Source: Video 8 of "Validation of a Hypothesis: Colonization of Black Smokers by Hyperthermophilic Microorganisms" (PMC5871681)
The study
The authors grow two hyperthermophilic Archaea, Pyrococcus furiosus and Methanocaldococcus villosus, with small particles of lava or ground hydrothermal chimney (black smoker), and use high temperature light microscopy and electron microscopy to ask how cells behave near such solids and whether they attach.

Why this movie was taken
It is a comparison for the other movies, which were focused close to the bottom of the glass capillary. Here M. villosus cells are filmed with the focus plane in the middle of a sealed rectangular glass capillary (inner height 100 µm). Single panel, greyscale, unlabelled live cells, no fluorescent marker. M. villosus was filmed at its growth temperature, 80°C, at 400-fold final magnification; the complete screen is shown. No scale bar. A partly cropped clock at the top runs for about 12 s. The text does not say whether particles were added to this sample, or what the large rings in the background are.

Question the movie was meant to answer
How do M. villosus cells move when they are observed away from a surface?

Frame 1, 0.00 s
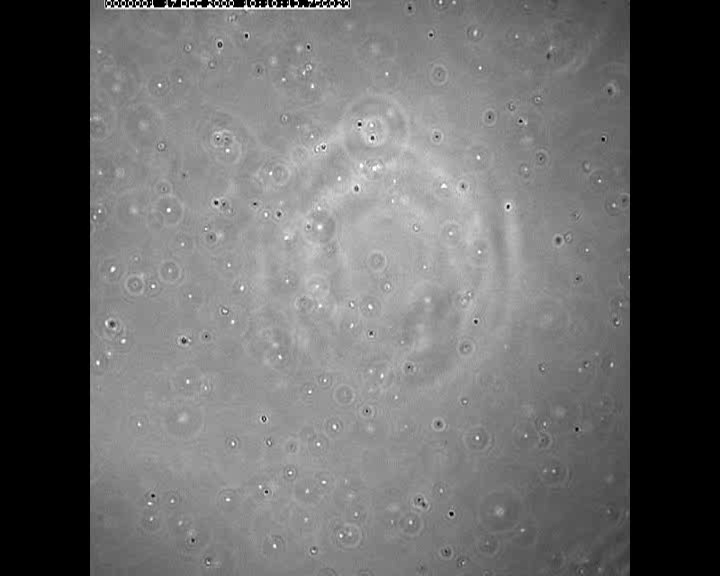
Methanocaldococcus villosus is a coccoid methanogen from a hot submarine vent system, living on H2 and CO2 near 80°C. Each cell carries a dense coat of archaella, filaments related to type IV pili, which an ATP-driven motor rotates to push the cell through liquid. In earlier work the same filaments also anchored cells to surfaces and to each other, and the species swam at hundreds of body lengths per second, with slower zigzag movement reported close to surfaces. Focusing in the middle of the 100 µm capillary takes the glass out of the cells' immediate surroundings, so this movie asks what swimming looks like when there is nothing nearby to explore or grip.

At the start, the cells are dispersed through the fluid, mostly single, with a few close pairs or small groups that may be dividing, touching or merely overlapping in projection. Compact dark or bright spots beside widely ringed ones indicate cells at many depths, since defocus changes their contrast; ring size therefore does not report cell size. No large aggregate or attached layer is evident in this plane. One still cannot separate swimmers from drifting cells, or exclude mineral particles among the spots; displacement over the next frames must do that.

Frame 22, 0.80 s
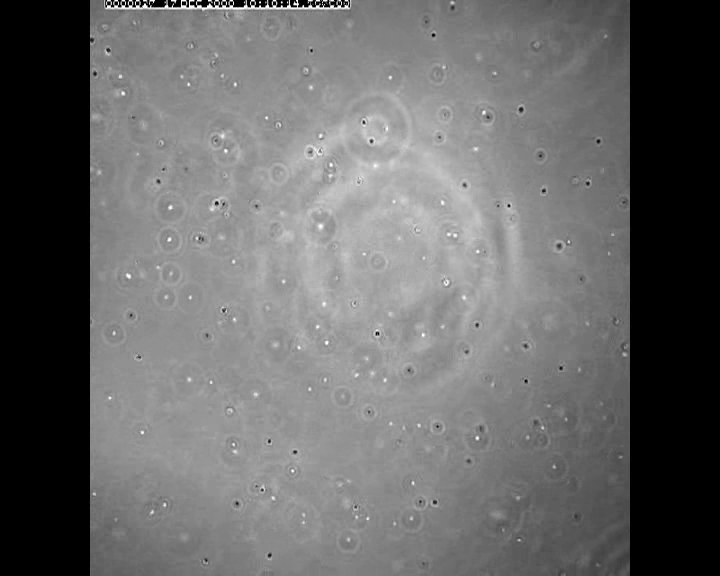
The population now separates into swimmers and cells that barely travel. Beside slow neighbours, one cell crosses the fluid on a nearly straight path throughout this interval. A second, nearby one moves steadily on a clearly different heading. Bulk flow would carry neighbours at the same depth together, and Brownian motion would make them jitter, so active propulsion by the archaella is the likelier cause. Neither shows a clear reversal or zigzag, which would fit long runs where no surface interferes.

These two are among the slower swimmers, at about ten spot widths in 0.8 s. Many others pass through while they travel, typically covering some 50 spot widths per second, and one goes about 26 spot widths in 0.3 s on a nearly straight line. Speed therefore differs widely between cells, and the brief visitors to this plane are mostly the quicker ones.

Most other spots, sharp and ringed alike, wander by no more than about one spot width. Diffusion of free bodies would give that much, so they may be idle cells or suspended particles, and nothing here requires them to be held on the glass.

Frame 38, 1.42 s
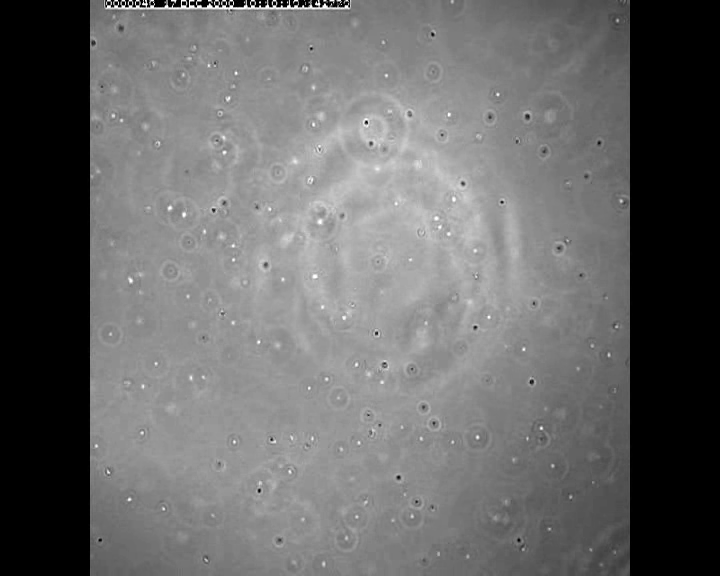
Fast swimmers pass through a background of slow or idle cells, and their runs are straight. One cell crosses about 18 spot widths in 0.34 s with hardly any bend, and the typical pace of the runs now in view is some 40 spot widths per second. Around the centre, cells appear and vanish within about a tenth of a second while their neighbours stay put. One dark cell there may cover five or six spot widths in 0.07 s, if the two sightings are the same cell, which is faster than most but within the range of the traced swimmers. Such sustained speed needs the archaella driving hard, and no traced run turns back on itself here.

The slow cells are not all alike. Some sharply focused ones shift only about one spot width in 0.6 s, in differing directions, which argues against a shared current and suggests diffusion or weak propulsion. Others stay almost in place, as some diffusing cells will by chance over so short a time. Cells that leave view could have moved sideways or out of depth, and this single plane cannot always separate the two.

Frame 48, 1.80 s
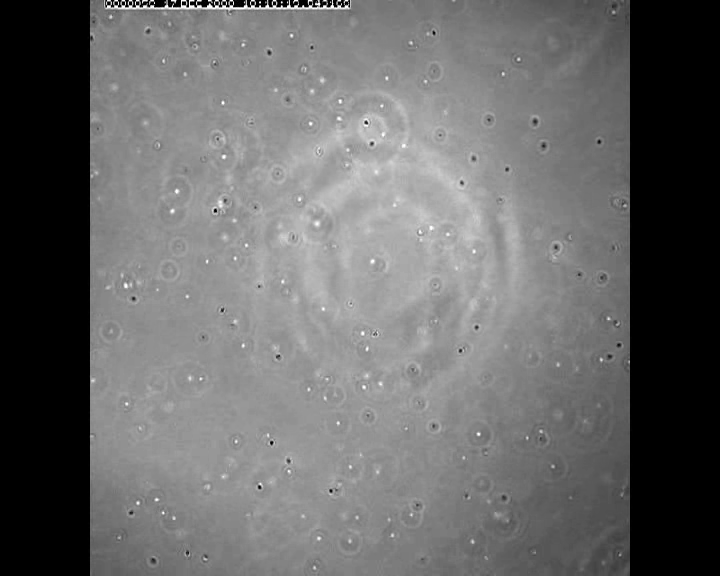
Over this interval at least two cells swim independently through the mid-depth fluid. One, now near the centre, passes over a barely moving ringed cell and comes out on the other side within about 0.2 s, without deflecting or dragging it. They probably lie at different depths, so at least this apparent pair is a brief overlap rather than contact or division. The swimmer also turns from dark to bright, consistent with climbing or sinking as it travels, though optics alone can't say which.

A second cell advances steadily and almost straight, three or four spot widths in 0.38 s, while its ringed neighbour stays put. Its pace is roughly half that of the crossing cell, so propulsion seems to vary between cells. Neither visibly reverses.

Two sharp dark spots hardly move. The slow spots as a group shift only about half a spot width in this time, each its own way, as free micrometre-sized bodies would, so two that happen to stay near their starting points are still compatible with idle cells suspended in the fluid.

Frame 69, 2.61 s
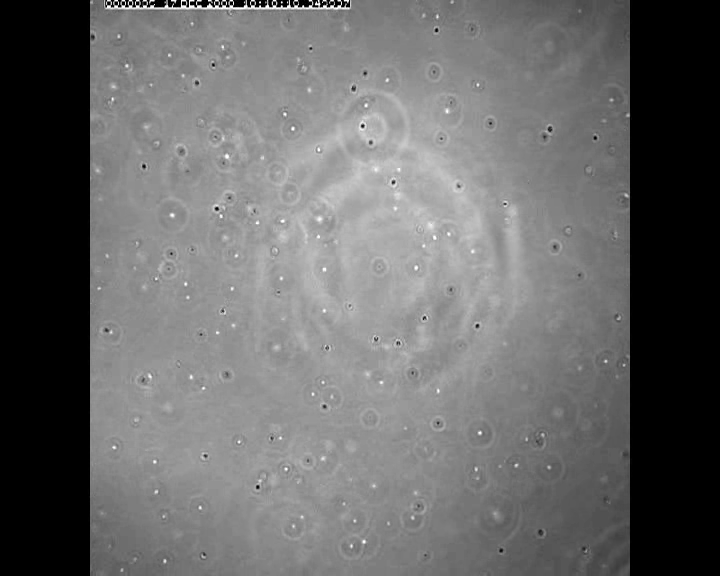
Individual cells are swimming through depth as well as across the plane. One cell, at first beside a similar ringed neighbour, moves steadily away over the whole 0.8 s, covering about six spot widths on a nearly straight path. Its broad ring and bright centre tighten to a small dark spot, so it is probably swimming into focus. The neighbour hardly moves, so the two are not firmly tethered, and this sustained heading points to archaellar thrust rather than diffusion.

A second, dark cell seems to bend its path by roughly a right angle and then hold its new heading until it overlaps an almost still cell. If the sightings are one cell, mid-depth swimming includes gradual turns as well as straight runs. A smooth turn differs from the abrupt back-and-forth of a zigzag. Straight runs are the commoner kind: the longest fast one here covers about 26 spot widths in 0.27 s with almost no bend.

Other sharp cells shift only half to one spot width in differing directions, as diffusion would produce, and several move still less.

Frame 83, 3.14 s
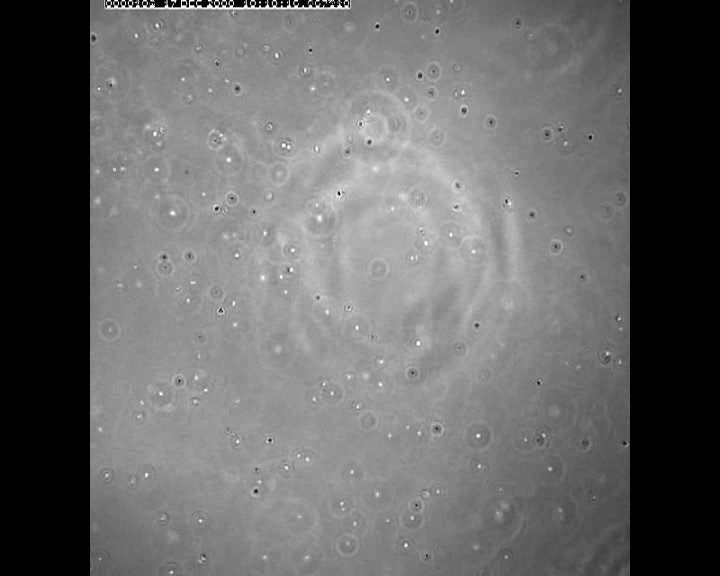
The quickest clearly traced swimmer so far crosses a cluster of slow cells in an almost straight line. It covers about 30 spot widths in 0.27 s, in even steps, and changes from dark to bright on the way, so it is probably swimming through depth as well. The slow cells it passes are neither dragged nor visibly disturbed.

Mid-depth swimming also includes curved runs. One ringed cell first advances, then bends gradually to the side, covering about six spot widths in 0.5 s before it overlaps other spots. Its ring tightens to a sharp dark spot, so it too is probably changing depth. Sustained archaellar thrust with slowly drifting orientation could bend the path this way. Nothing in the track resembles an abrupt zigzag reversal.

A second cell emerges beside a nearly still dark cell and travels about three spot widths from it in 0.35 s, arguing against a lasting bond between them. Elsewhere, two overlapping cells drift one to two spot widths the same way while their centres draw closer. One is sharper and the other widely ringed throughout, so they probably lie at different depths, and contact remains unproven.

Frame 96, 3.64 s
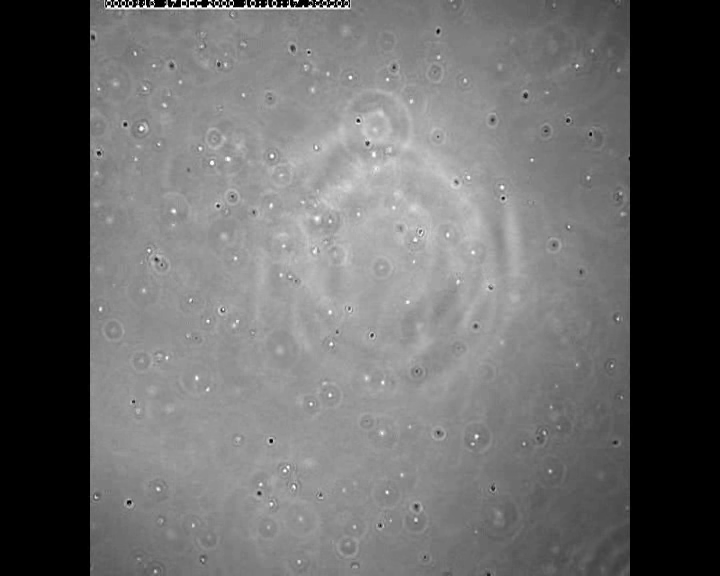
Swimming at mid-depth now includes a turn tight enough to nearly reverse the heading without a sharp corner. One cell can be followed at almost every step: it advances, swings sideways and ends travelling back along an arc about four spot widths long in 0.5 s. The individual steps are short enough for diffusion to contribute, but the steady turning in one sense favours weak archaellar thrust, perhaps applied off-centre. An abrupt zigzag would look different. Faster cells bend far less: the longest fast run here covers about 19 spot widths in 0.2 s and is almost straight.

The two overlapping cells stay together, shifting up to about two spot widths the same way while the line between them rotates. A linked pair tilting in depth could do this, but one cell stays sharp and the other ringed, so chance overlap of cells at different depths is likelier.

Nearby sharp dark spots stay virtually fixed, which excludes whole-frame shift as the cause.

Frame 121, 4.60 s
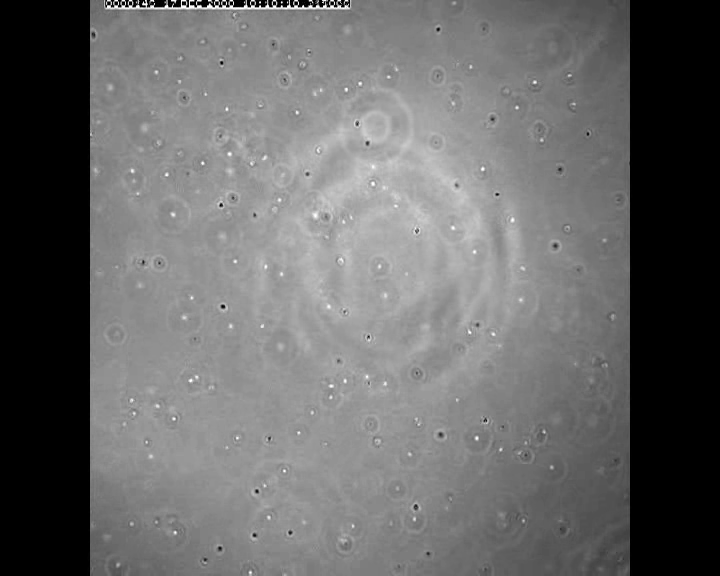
The overlapping pair of the earlier intervals comes apart in mid-depth fluid, so any contact between its cells was at most loose or temporary. The ringed cell stays nearly in place while its darker partner drifts between two and three spot widths away, roughly doubling their centre-to-centre distance. A gap now divides them, and they have differed in focus all along, so this was probably one cell drifting slowly past another at a different depth rather than a division or a broken bond. The partner moves slowly and least in the later steps, so diffusion or weak thrust could account for it. Long archaella could still span the gap, but would be invisible here.

Another cell keeps a nearly straight heading for at least 0.65 s, covering about six spot widths in similar steps before it nears the edge of view. Such persistence is what steady archaellar thrust should produce. A second cell, probably followed throughout, travels the same general way at roughly half that pace; nearly fixed neighbours argue against a shared current at their depth. Neither visibly reverses.

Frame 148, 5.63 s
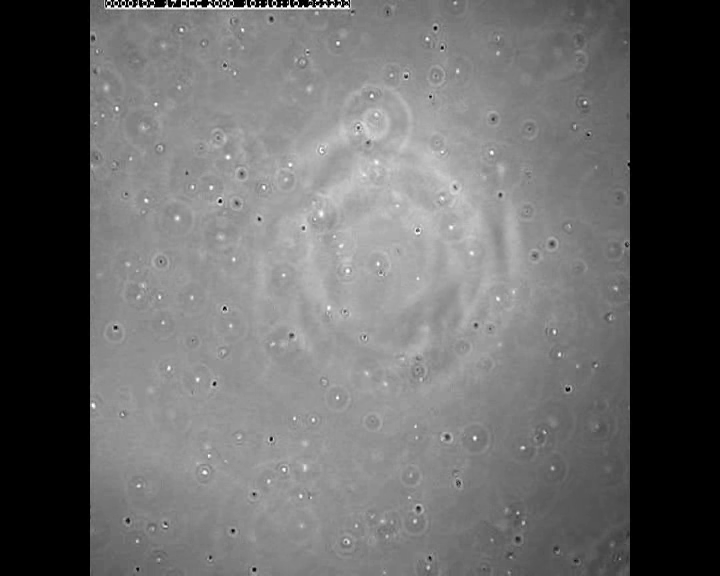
Two modes of movement coexist at mid-depth: some cells wander slowly while others run fast and straight. Several sharply focused cells shift only half to one or two spot widths over the whole second, each its own way, about what diffusion gives a free micrometre-sized cell at 80°C. These archaella are probably idle or pushing weakly. Around them, the cells that appear or vanish within 0.15 to 0.2 s are swimmers, typically covering nearly 40 spot widths per second. One crosses about 26 spot widths in 0.27 s on an almost straight line.

Slow movement also reshapes apparent pairs. One cell edges steadily away from its ringed neighbour for about 0.7 s, then can no longer be identified. In another pair, the ringed partner swings some 40° around a nearly still dark cell as their spacing widens slightly. Neither behaves like a rigid dividing pair, and independent diffusion would suffice, though a loose archaellar tether isn't excluded for the second.

At least two dark spots barely move for the full second. The slow spots together spread as diffusion requires, so such small shifts are expected for some free cells and don't mark them as attached.

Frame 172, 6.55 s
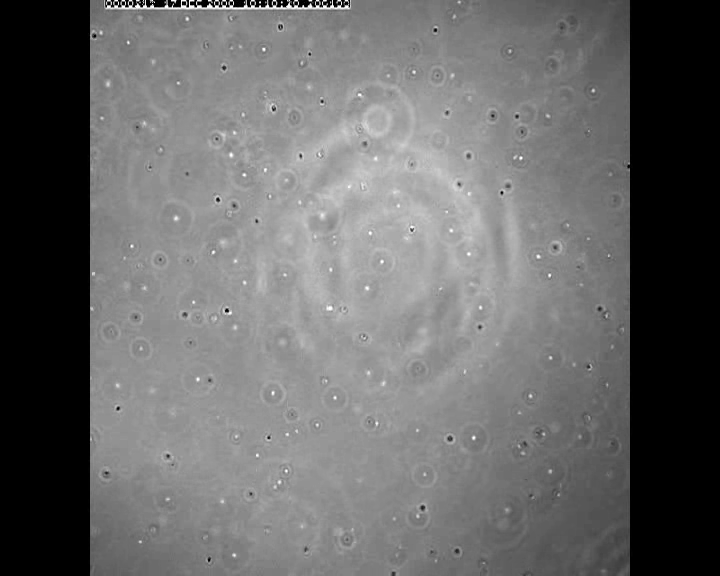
Mid-depth swimmers come close to slower cells, at least in projection, and leave again without carrying them along. In one apparent pair of dark cells, one leaves its place within 0.15 s while the other barely shifts. Departure that abrupt suits archaellar swimming better than diffusion and argues against a firm bond. Elsewhere a dark cell appears beside a nearly still ringed cell, stays close for at least 0.15 s and is gone by the next step, which could be a short pause, a loose contact or a pass at another depth. A slower bright cell moves some five spot widths and ends almost touching another slow cell. Through the same fluid a faster one runs about 21 spot widths in 0.38 s, nearly straight, its contrast steady.

One ringed cell drifts steadily sideways by just over one spot width in 0.9 s while contracting to a sharp dark spot, so it is probably changing depth slowly. Diffusion or weak thrust would suffice. Another close pair stays together with little change in spacing, as two slowly diffusing neighbours can by chance over so short a time. Neither zigzags nor a growing cluster is evident.

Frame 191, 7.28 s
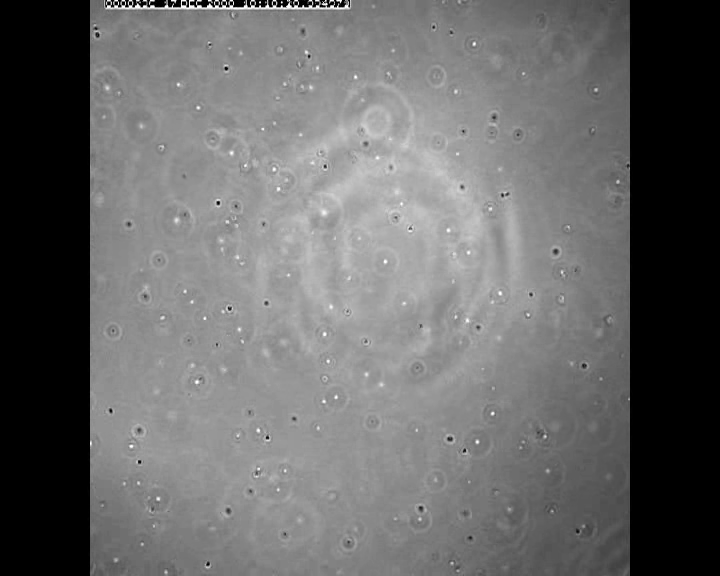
Pairs are dissolving and forming through slow movement, while faster swimmers pass among them. Two cells that start almost touching come apart: one keeps nearly its place, while the other, which had only just arrived beside it, moves away in small, fairly even steps and roughly quadruples their spacing in 0.73 s. That steady heading, continuing on from its approach, suggests weak archaellar thrust, although diffusion could contribute. The cell left behind acquires a broader ring, so it is probably changing depth too. As with the earlier separation, there is no sign of a rigid bond.

The reverse occurs nearby, where a dark cell creeps towards the centre of a nearly still ringed cell and stays over it for the last 0.2 s. Their different focus makes overlap at separate depths likelier than attachment, and no cluster grows around them.

At least two other cells barely move, arguing against a shared current. Many bright and dark cells enter or leave the plane within about 0.12 s, and these are mostly swimmers on straight, independent headings, one covering about 19 spot widths in 0.3 s. None of the traced runs reverses.

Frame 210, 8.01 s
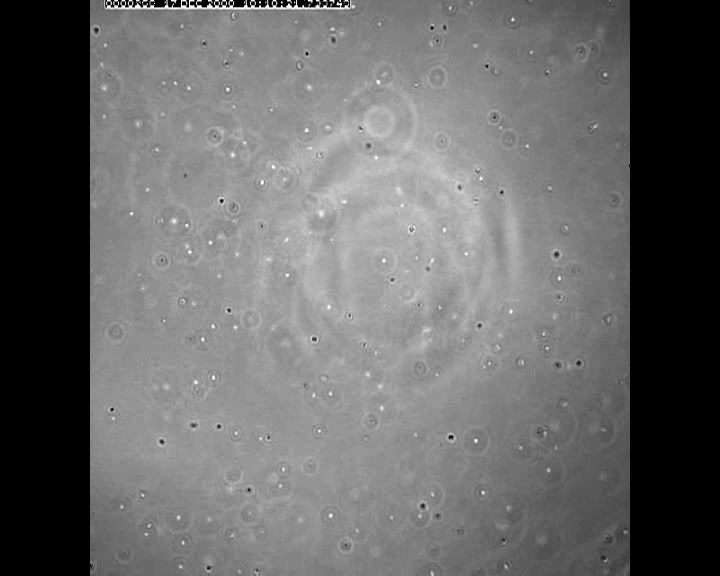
Swimmers repeatedly come close to a nearly stationary neighbour at mid-depth and leave without stopping or dragging it along. Near the centre, a second cell appears within about two spot widths of a slow dark cell and is gone 0.11 s later. Another dark cell then approaches, passes beside the same cell and continues along an almost straight line, covering roughly seven spot widths in 0.23 s. Its two steps are nearly equal, which favours steady archaellar thrust, and its pace is close to the ordinary one for swimmers now in view. A faster run elsewhere covers about 18 spot widths in 0.34 s with little bend. Close passage without slowing or turning suggests that the archaella did not catch on the neighbour, although the two may lie at different depths.

Elsewhere, a dark cell leaves its ringed companion within about 0.2 s, while the companion barely moves for the full interval. By contrast, a dark and a ringed cell near the lower edge remain close, as slow cells can without being joined. No traced run shows a zigzag, and no cluster grows.

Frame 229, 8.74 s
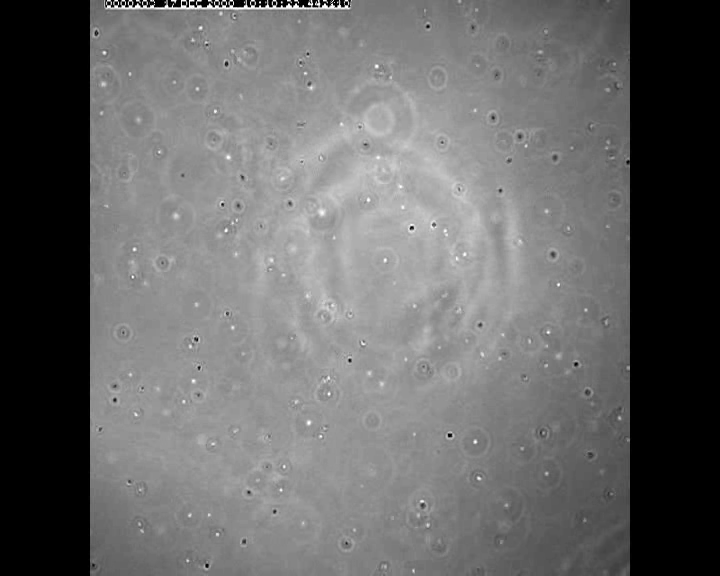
Slow locomotion at mid-depth again includes a change of depth. One dark cell can be followed at every step as it moves between four and five spot widths in 0.73 s, mostly along one heading, while its compact image opens into a broad ring. It is therefore probably leaving the focal plane. Diffusion alone would seldom carry a free micrometre-sized cell this far so steadily, which favours weak archaellar thrust. A ringed cell elsewhere shifts only about one spot width in a different direction and a dark neighbour barely moves, arguing against a current shared across depths.

Faster cells account for the visitors around slow spots. Near one fixed bright spot, several dark cells come close together by 8.62 s, but at least one has left its side 0.12 s later. Brief crossing at different depths explains this as well as fleeting contact; no lasting aggregate forms. Swimmers in this interval typically cover about 40 spot widths per second, and the longest traced run, about 19 spot widths in 0.27 s, is almost straight, so passing cells would naturally stay beside a slow one for only a frame or two.

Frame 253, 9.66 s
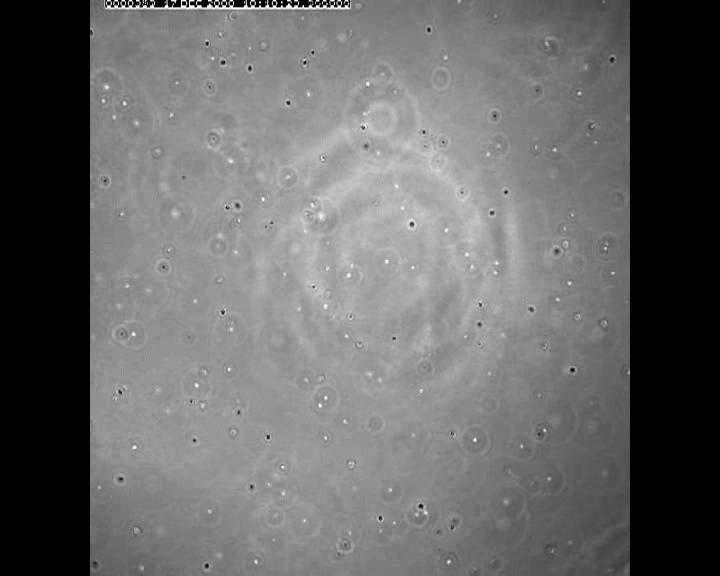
A steady run by one archaellated cell now carries it across the mid-depth fluid much faster than its slow neighbours. If three successive sightings are one cell, it covers about eleven spot widths in 0.3 s in two nearly equal, almost collinear steps. Its broad dark ring tightens to a sharp spot on the way, so it is probably swimming through depth as well. Thrust sustained in one direction explains this better than diffusion. The pace is an ordinary one for the swimmers now crossing the plane, which typically cover about 40 spot widths per second and in the quickest tenth more than twice that.

Neighbours shift only about half to one spot width over the whole 0.9 s, in differing directions, again arguing against bulk flow. Even a nearly fixed dark spot at the centre creeps about half a width, so it is probably suspended rather than dirt in the optics. Brief visitors still appear beside slow cells, but no cluster grows.

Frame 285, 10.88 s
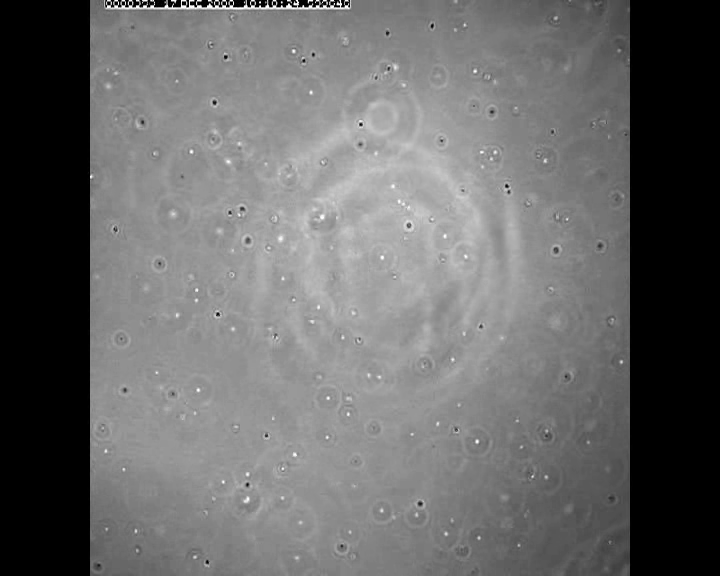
Slow, directed swimming still persists at mid-depth. If the successive sightings are one cell, a dark swimmer covers about seven or eight spot widths in 1.2 s, keeping broadly one heading through uneven steps. That is further than diffusion would usually take it, so weak archaellar thrust is likely. Much faster cells cross the same fluid, one covering about 22 spot widths in 0.27 s along a nearly straight line. Most slow neighbours shift about one spot width or less, again arguing against bulk flow. One bright cell nearby gains a wide ring while shifting about one spot width, so it probably leaves focus by diffusion or weak thrust.

A dark cell lies about three spot widths from an almost fixed one at 10.69 s, and a dark cell is almost touching it at 10.88 s. This suits approach, but not yet attachment, and depth remains unknown.

Short rows of spots appear briefly in several places. A fast swimmer shows as one spot at a time, so these are more likely several cells lined up by chance in projection than one cell imaged repeatedly, and they disperse.

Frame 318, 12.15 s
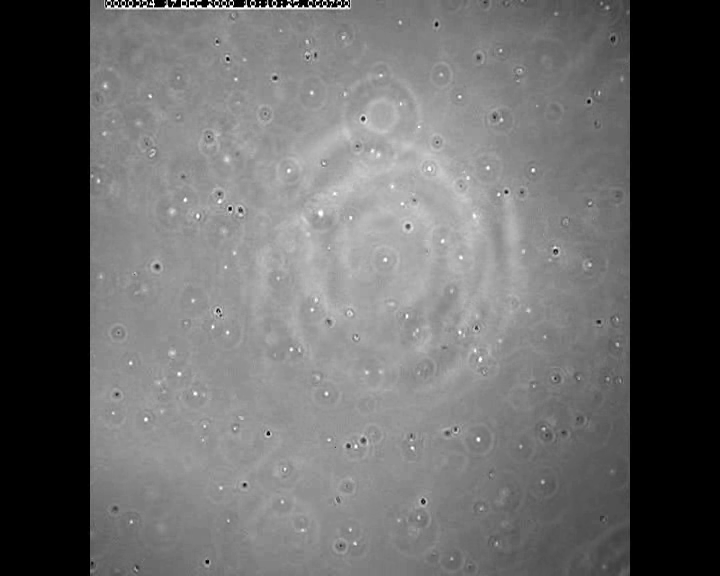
Swimmers keep passing close to slow cells at mid-depth without building a cluster. A dark third cell lies within about two spot widths of a close dark pair at 11.30 s and is no longer there 0.2 s later. The near-contact seen at 10.88 s has probably also ended, since only one dark cell is still at that site, which argues against firm archaellar capture there.

The dark pair itself barely moves for 1.27 s, and its spacing changes by only about half a spot width. That is within what two free, idle cells can do by chance, because a slow spot here typically strays by less than one spot width in a second. These two had lain near each other from the start, yet their movements have been independent and their spacing has varied more than twofold, so no bond between them or to anything larger is indicated.

A short row of evenly spaced spots appears beside another slow spot and is gone 0.2 s later, most likely several cells passing in line. No traced mid-depth run has shown a clear zigzag.

